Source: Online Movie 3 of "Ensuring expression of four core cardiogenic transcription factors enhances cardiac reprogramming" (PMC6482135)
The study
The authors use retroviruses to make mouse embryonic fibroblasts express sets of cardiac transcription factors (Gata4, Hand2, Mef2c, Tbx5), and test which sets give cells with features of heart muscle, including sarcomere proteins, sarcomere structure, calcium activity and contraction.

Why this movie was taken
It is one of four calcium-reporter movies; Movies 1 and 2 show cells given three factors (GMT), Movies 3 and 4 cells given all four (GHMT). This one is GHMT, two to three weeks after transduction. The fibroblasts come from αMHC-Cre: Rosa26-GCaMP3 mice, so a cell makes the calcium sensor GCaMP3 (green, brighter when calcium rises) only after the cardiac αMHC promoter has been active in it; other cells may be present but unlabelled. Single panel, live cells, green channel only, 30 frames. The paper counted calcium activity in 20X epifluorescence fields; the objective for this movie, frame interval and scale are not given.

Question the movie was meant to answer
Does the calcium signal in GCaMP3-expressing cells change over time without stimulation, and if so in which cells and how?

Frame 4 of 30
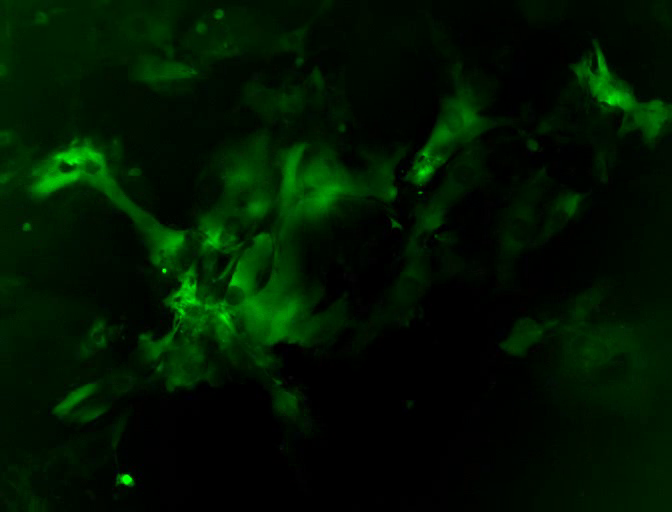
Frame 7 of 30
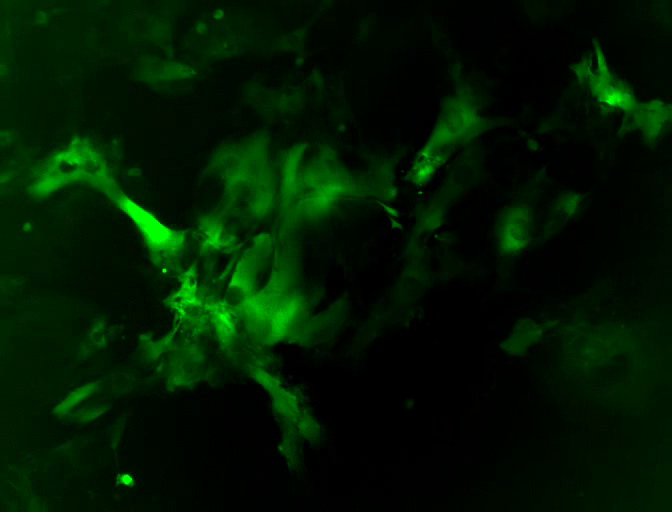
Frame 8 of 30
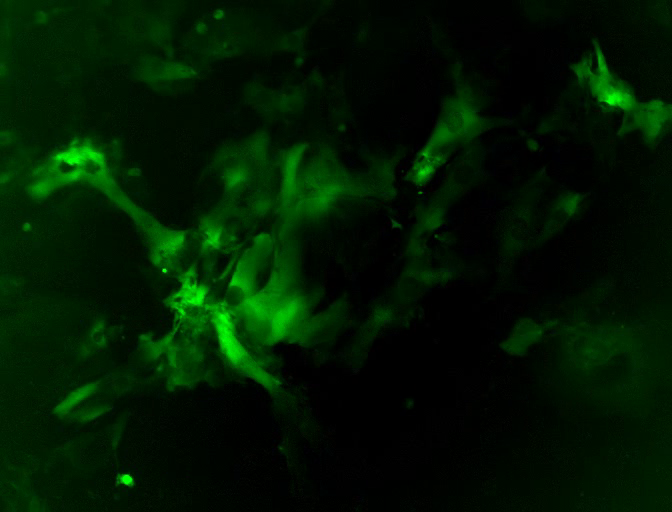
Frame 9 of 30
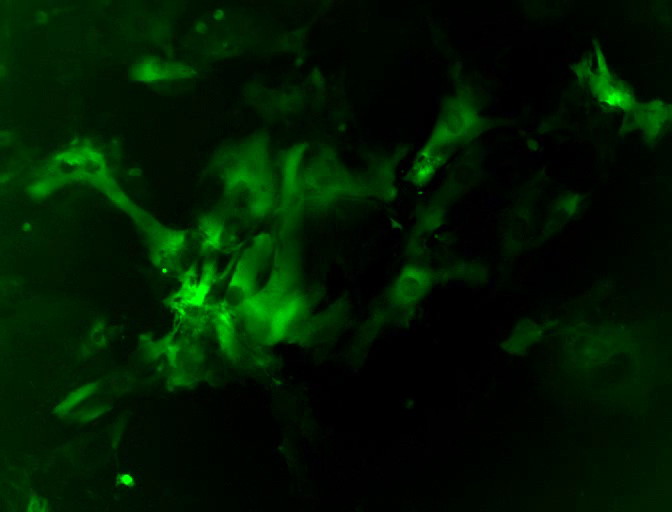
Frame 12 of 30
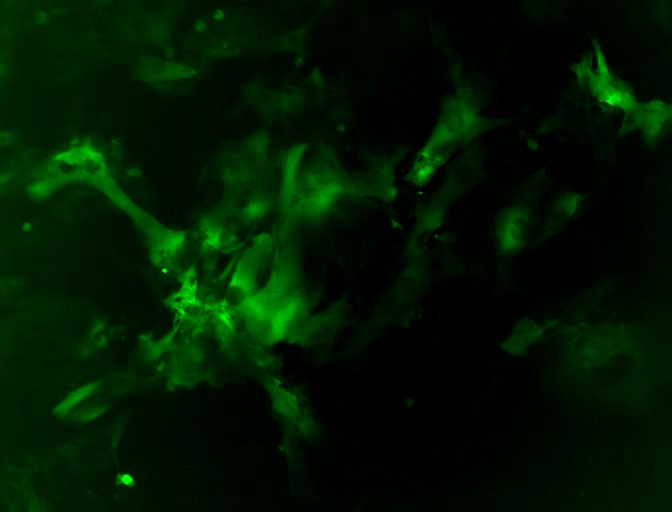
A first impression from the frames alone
Two-to-one response along one apparent cell: the tip fires every cycle, the inner stretch on every second cycle. Seen: the outer tip leads every pulse, roughly every four to six frames. The inner stretch flares strongly only with pulses two, four and six (frames 8, 17, 27) and not with pulses one, three and five (4, 12, 22). The strong inner flares are therefore nine and ten frames apart, twice the tip's period. Known: an excitable domain that recovers more slowly than its pacemaker can follow every second stimulus, as in conduction block or calcium alternans. Inference: the inner part may have slower store refilling or receptor recovery, or may be a second overlapping cell entrained at half the rate. Only three inner flares are available, so chance is not excluded. The seventh pulse begins in frame 30 and should fail if the pattern holds, but the movie stops there.

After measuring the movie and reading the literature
Inner stretch flares on alternate pulses, from its own end
In one strand of one reprogrammed heart-like culture, the outer part pulses with calcium every four to five frames while the part nearest the cell cluster flares strongly on only three of six pulses, the even ones, and in all three the flare shows at its far end before the middle lights, so it may be a second cell or start site rather than a wave that gets through every other time.

What cannot be tested comes first. The movie has no membrane label, no frame interval and no voltage record, so whether the strand is one cell or two, and whether its parts are coupled, stays open. Everything below concerns one strand and six complete pulses.

The first reader's pattern is in the pixels. The tip pulses at frames 3, 7, 11, 16, 20, 25 and 30. The stretch nearest the cluster flares strongly on 3 of 3 even pulses (101 to 130 grey levels) and on 0 of 3 odd ones (at most 28). The odd response is not always zero: in frame 22 a faint narrow strand appears beside a brighter neighbour, so a partial response is possible.

The timing differs from the description. The inner flare begins in frames 7, 16 and 26, one frame earlier than stated, at the end farthest from the tip. A dark gap then separates it from the outer segment in 3 of 3 cases, in raw and in normalised values. A front travelling inward from the tip cannot light the far end before the middle. This speaks against a tip wave that simply gets through every second time, and favours the reader's alternative of a second cell or start site. The early light is a narrow strand centred where the flare is, but its two-dimensional footprint matches the later flare well only in frame 26, moderately in 16 and weakly in 7. An overlapping structure may contribute.

One measurement goes against full independence. While the gap is still dark, the neck of the outer wave is far brighter on even pulses (97-104) than on odd ones (8-41), and odd waves stop at 83-101 px against 122-125 px. Tip amplitude and tip intervals do not alternate. Coupling or a conduction effect at the junction could explain the neck; so could overlap of two cells.

Three flares are few. Strict alternation given three in six has probability 0.10, and an uncoupled train with the same gaps passes at 3 of 11 phases. It repeats in 0 of 3 other calcium movies, by a search that does find this strand.

The source paper counts flashing cells and shows one bar chart; its Methods give no time-lapse analysis. The nearest work opened reports alternating regions within paced atrial cells. What remains new is the setting and the far-end-first pattern, in a single strand.

Verdict: the alternation is confirmed as seen; converging fronts from two domains is the better but unproven reading, at about 60 percent.

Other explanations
1. One cell, tip wave passing 2:1 into a slowly recovering inner part (the reader's first idea). For: 3 of 3 alternation; odd waves stop at 83-101 px, even ones reach 122-125 px; the neck alternates; an inner residue in frame 1 fits an earlier even pulse; the partial response in frame 22 fits a recovering segment. Against: far end lit before the gap in 3 of 3. About 20%.
2. Alternating whole-strand excitation, an unseen electrical event starting release at both ends on even pulses. For: both ends and neck strong together. Against: tip amplitude does not alternate (odd 38, 34, 30; even 38, 22, 40), mid-strand overlaps (odd 40, 64, 63; even 81, 70, 54), and tip intervals are steady at 4-5 frames. No voltage record. About 15%.
3. Undersampling hides odd inner flares. Against: each strong flare spans at least two frames. Frame interval unknown. About 5%.
Cross-cutting: chance phasing of uncoupled oscillators remains open (3 of 11 phases).

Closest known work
Nearest, opened: PMC9855423, calcium alternans in paced rabbit atrial myocytes. It states that alternans can vary within a cell, with longitudinal gradients and regions out of phase. Same: part of a strand responds on alternate beats. Differs: paced adult single cells. Left as new: only the setting (unpaced reprogrammed fibroblasts, one strand) and the far-end-first pattern.
Others opened: PMC3877395, a model in which fluctuations make subcellular regions alternate out of phase; PMC6800441, same reporter and group, counts of oscillating cells in the passages found; PMC4579788, spontaneous transients in reprogrammed cells, no alternation in the passages found; PMC3935923, groups beating synchronously; PMC2928752, astrocyte gap-junction model, no 2:1 filter in the passages returned.
Not opened: PMC4935945 (title and opening only), modelled wave block at heterogeneities, Wenckebach block in the title.

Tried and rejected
- A check trace failed by an indexing error; redone in a check.
- First 2:1 search (lag 0-1) missed the known strand, so its zero was discarded; repeated with lag 0-2.
- The call-18 exact-coincidence test (0 of 11 offsets) was not used as evidence: the real flares in 8, 17, 27 also lag the arrival frames.
- Glare as the whole cause of the early far-end light: cross-section is a narrow centred strand in 3 of 3; partial glare not excluded.
- Alternating tip intervals or tip amplitude as the cause: neither alternates.
- Saturation: rejected.
- Delta F/F not used, because overlying cells add to the inner baseline; own-peak normalisation and raw levels agree on the gap.

